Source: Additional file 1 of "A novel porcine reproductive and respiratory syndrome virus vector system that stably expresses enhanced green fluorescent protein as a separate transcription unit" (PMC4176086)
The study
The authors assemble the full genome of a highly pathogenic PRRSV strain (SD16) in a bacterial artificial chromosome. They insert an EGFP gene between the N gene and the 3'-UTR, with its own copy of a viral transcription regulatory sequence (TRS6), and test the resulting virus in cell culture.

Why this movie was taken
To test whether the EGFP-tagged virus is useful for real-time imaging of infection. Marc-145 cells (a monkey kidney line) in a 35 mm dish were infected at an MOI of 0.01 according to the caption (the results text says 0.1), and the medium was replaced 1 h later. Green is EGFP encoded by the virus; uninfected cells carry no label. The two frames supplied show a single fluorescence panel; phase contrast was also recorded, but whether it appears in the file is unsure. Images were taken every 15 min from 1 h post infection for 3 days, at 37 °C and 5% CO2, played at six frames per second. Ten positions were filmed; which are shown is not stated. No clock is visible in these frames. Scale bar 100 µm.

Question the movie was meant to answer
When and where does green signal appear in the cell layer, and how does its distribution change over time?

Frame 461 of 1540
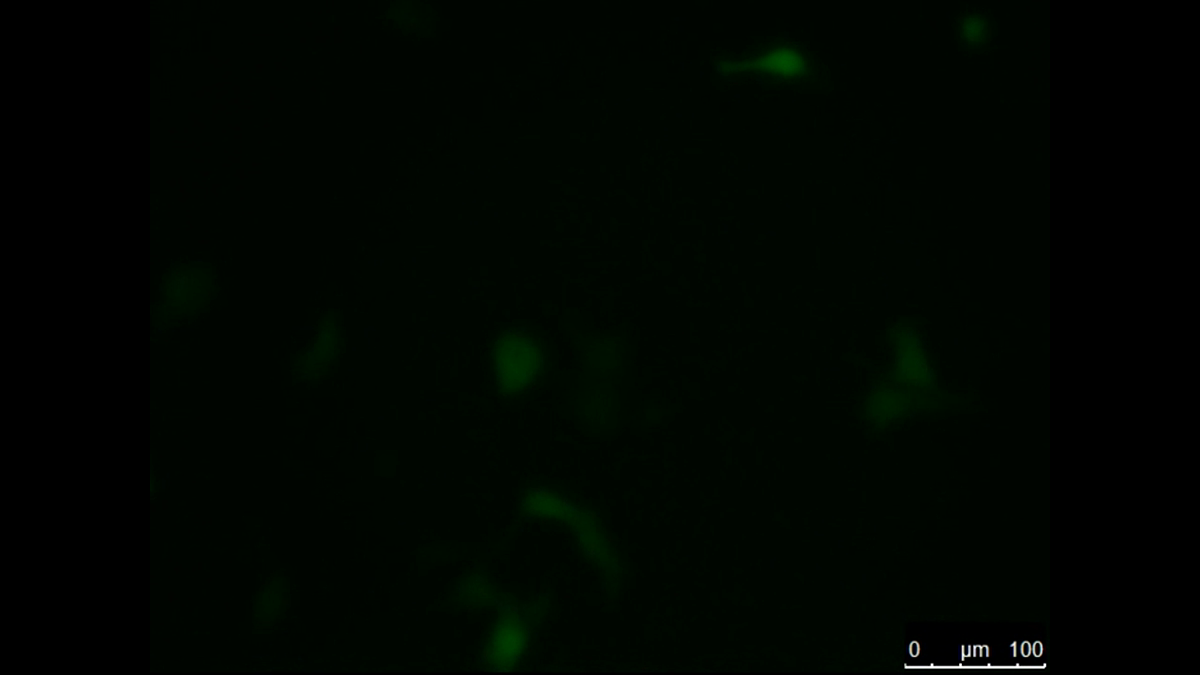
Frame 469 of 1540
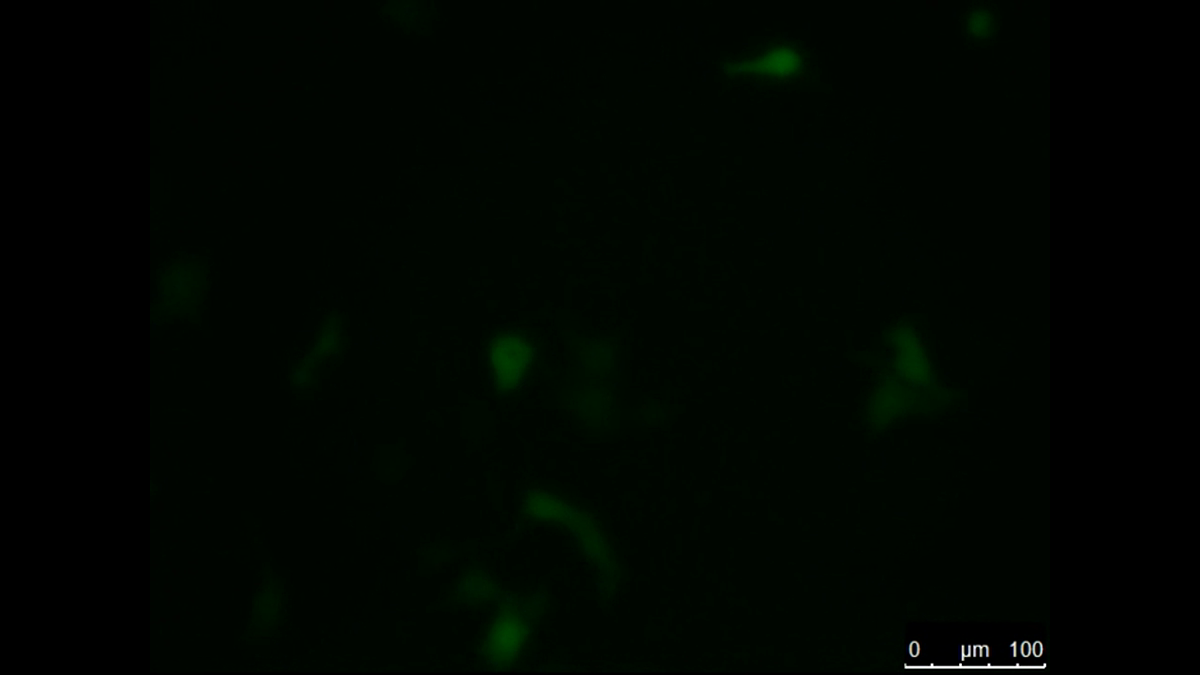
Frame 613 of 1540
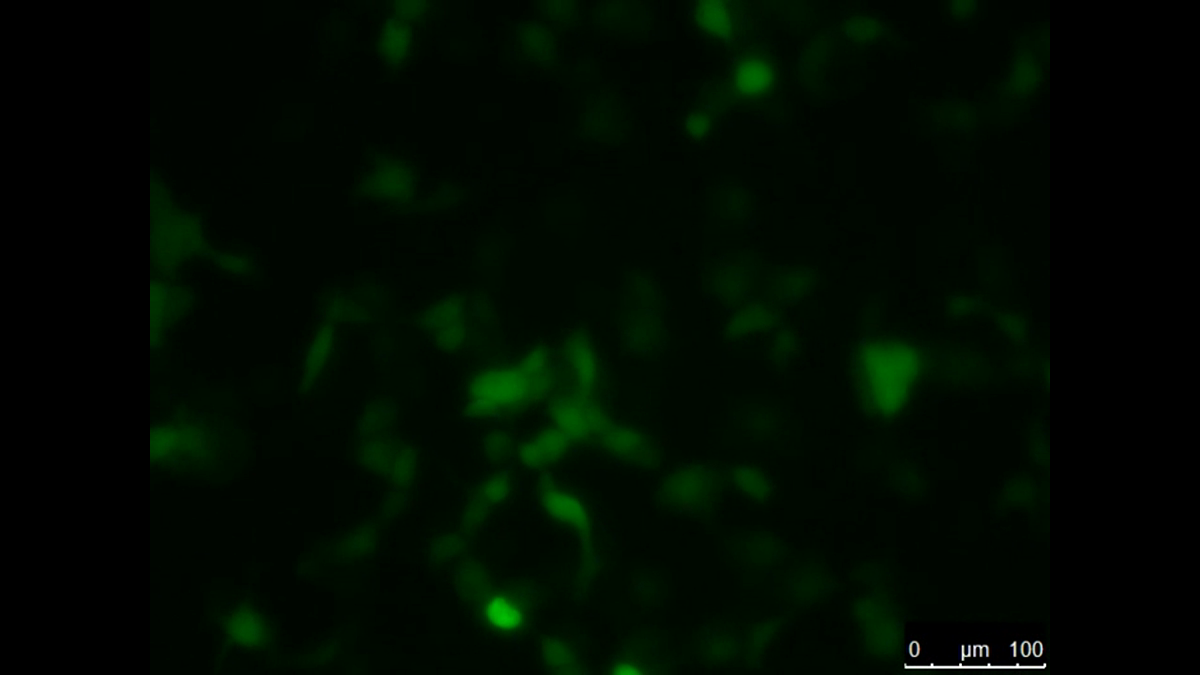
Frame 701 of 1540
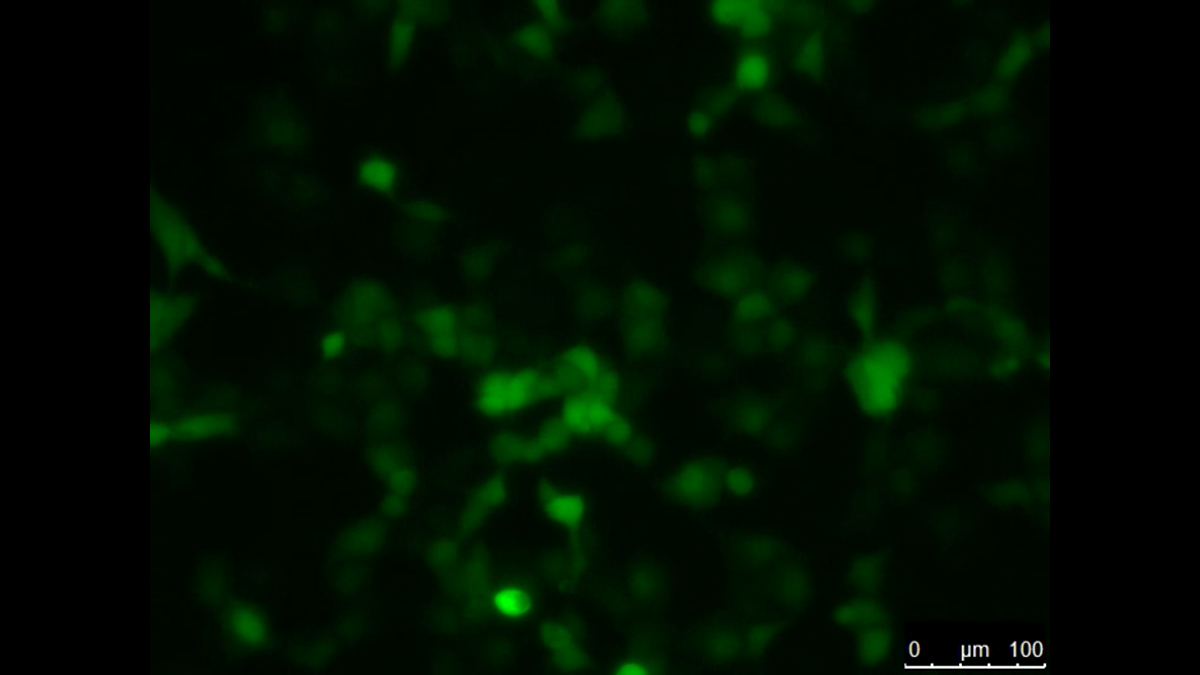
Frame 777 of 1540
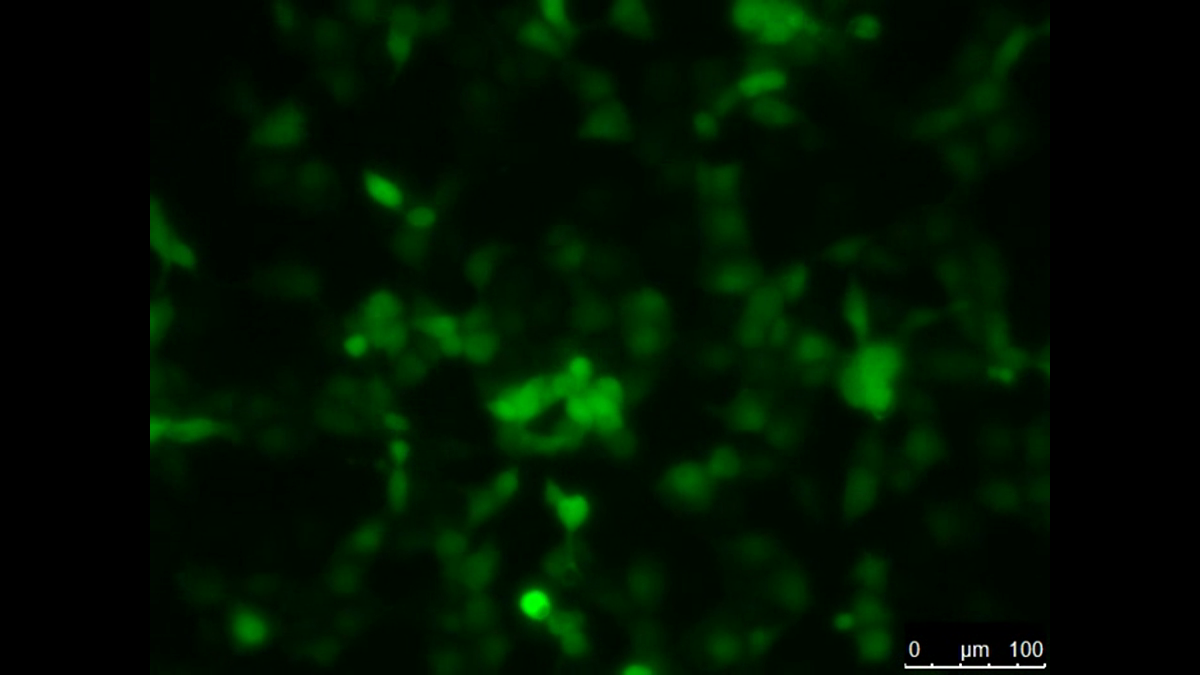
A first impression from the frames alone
Second-wave cells mostly settle at much lower EGFP than the early founders. The frames show that the few cells lit by about 23 to 25 h keep brightening. Most of the 70 or more cells that appear from about 27 to 36 h stay dim and broad for many hours, and become bright mainly when they shrink. The paper's background does not explain this split. Established knowledge: reporter genes in arteriviruses can be lost or silenced by recombination, infected tissue can signal to neighbours through innate responses, and a higher local virus dose can damage cells before much reporter is made. Inference: the later cells may carry virus that has partly lost EGFP, may be partly protected, or may be infected under different conditions from the founders. Cell thickness and focus could exaggerate the difference.

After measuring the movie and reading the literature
Late green cells: younger, and later also slower
Cells that turn green later look much dimmer than the first green cells mostly because they have had less time to fill with green protein, but in this one field those lighting up after about 31 h also gain green more slowly, for a reason the movie cannot settle.

What the film cannot show comes first: there is one field, no second movie, no virus-protein stain, no volume marker and no late-infection control, so no cause is tested.

The first reader saw a few bright founder cells and many dim later ones. At any one moment this is plainly there: at 36 h, cells lit before 25 h have median brightness 61 (n=15) and later cells 17 (n=95). Display changes and saturation do not make it.

Green protein accumulates, so cells must be compared at equal age. Divided by hours since switch-on, brightness at 36 h is 4.3 in 16 founders and 4.1 in 82 later cells (p=0.70), with the same result at 33 and 40 h and for integrated signal. Most of the visible gap is age.

Equal-age counts show what remains. Of cells lit at 27-31 h, 14 of 33 fall below the founder lower quartile at 6 h and 15 of 28 at 15 h, against a quarter expected; this mild shift is not distinguishable from founders at 6 or 15 h, though mean brightness is lower at 10 h (p=0.043). Of cells lit at 31-36 h, 35 of 39 are below it at 15 h in mean and 25 of 39 in integrated signal; of those lit at 36-40 h, 14 of 15 and 13 of 15. These later cells also rise more slowly in their first three hours (p=0.026 and 0.0005 integrated). The trend is graded, without two classes, and appears without tracking.

Why is inferred. Integrated gain falls with culture time within every followable cohort, and cohorts do not differ in matched windows, which suits general slowing near the 48 h titre peak. But the matched test is weak, its intervals admitting a real deficit, and mean-intensity gains do differ in some windows. Less permissive late cells fit too. Reporter loss is not supported, since the insert is stable over ten passages. Protection by near neighbours is not supported: crowding correlations vanish at 10 h once onset is controlled, and at 6 h point the other way. Optics may contribute, as sharpness varies weakly with onset.

Shrinkage is only part of late brightening: 36 of 75 late cells pass 60, with area 0.75 times and integrated signal 1.83 times their early value.

The paper, with all five figures opened, does not compare waves. The nearest study found primary permissive cells and later clusters in this line. What is left is a modest, single-field late deficit of low interest.

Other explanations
Less permissive cells infected last (selection): about 0.25 for the residual. Fits the graded decline and slower early ramp; no permissiveness marker.
Neighbour protection such as interferon: about 0.08. Raw rank correlations at 10 h looked suggestive (distance to lit cell 0.21, p=0.03; lit neighbours -0.28, p=0.003) but vanish once onset is controlled (distance 0.05, p=0.65; neighbours -0.07, p=0.50; n=98). At 6 h more neighbours go with slightly brighter mean (0.20, p=0.03, n=110), opposite to protection. A dish-wide soluble factor is not excluded.
Partial EGFP loss: about 0.03. Against: one hump; stable insert and fluorescence over 10 passages in bulk. Fully EGFP-null cells would be unseen.
High local dose harming late cells: about 0.04. It predicts a faster early ramp; the ramp is equal or slower.
Optics and segmentation: about 0.2 of the residual. Normalised sharpness is similar (0.103, 0.096, 0.098, 0.122) and excluding cells near brighter ones leaves 42, 35, 25, 17 at 10 h (n=15, 27, 28, 9). Against dismissing it: sharpness does correlate with onset (0.21, p=0.018) and brightness (-0.33), some tracks merge cells, and areas of 31-40 h cells are smaller at 3 h (p=0.007). Cell height is unmeasured.

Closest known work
Nearest: PMC1635561 (opened, passages read): PRRSV antigen in MARC-145 shows primary infection of a few permissive cells to about 22 h, then secondary clusters on days 2-3. Same: cell line, two phases, timing. Differs: fixed antigen staining; I found no per-cell intensity by age. Left as new: only the age-matched comparison and the lower, slower rise after 31 h in one field.
PMC8814527 (opened): DsRed version, 3 h live imaging; no wave comparison.
PMC10999527 (opened): clustered or scattered spread; no intensity by age.
PMC4984635 (opened): VSV plaques, ring-averaged reporter intensity with defective particles; not cell age. Defective particles are untested here.
PMC11854656 (opened): rotavirus secondary infection is faster in MA104; timing, not brightness.
PMC5094736 (abstract only): earlier onset in HIV cell-to-cell spread.

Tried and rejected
Display rescaling, saturation and padded repeats: rejected. Short-track bias: tracks of 15 h or more still give 65, 53, 33, 19 (n=15, 28, 41, 16). Tracking: block analysis agrees for onset after 22 h. Neighbour glare: trend survives exclusion. Two classes: not seen. Crowding effect: gone after controlling onset. My first draft treated the matched-window null as strong and put field-wide slowing at 0.6; bootstrap intervals show it is weak, so it is lowered to 0.4. I had also written that gain stayed at 2,400-2,800 until 38 h; those are windows starting at 32-36 h, and the 38-42 h window is already 1,485. One object at top right, detectable from about 3 h as it enters from the edge, reaches only 33 grey levels at 23 h and leaves by about 30 h: a single early but dim case, possibly autofluorescent at first.

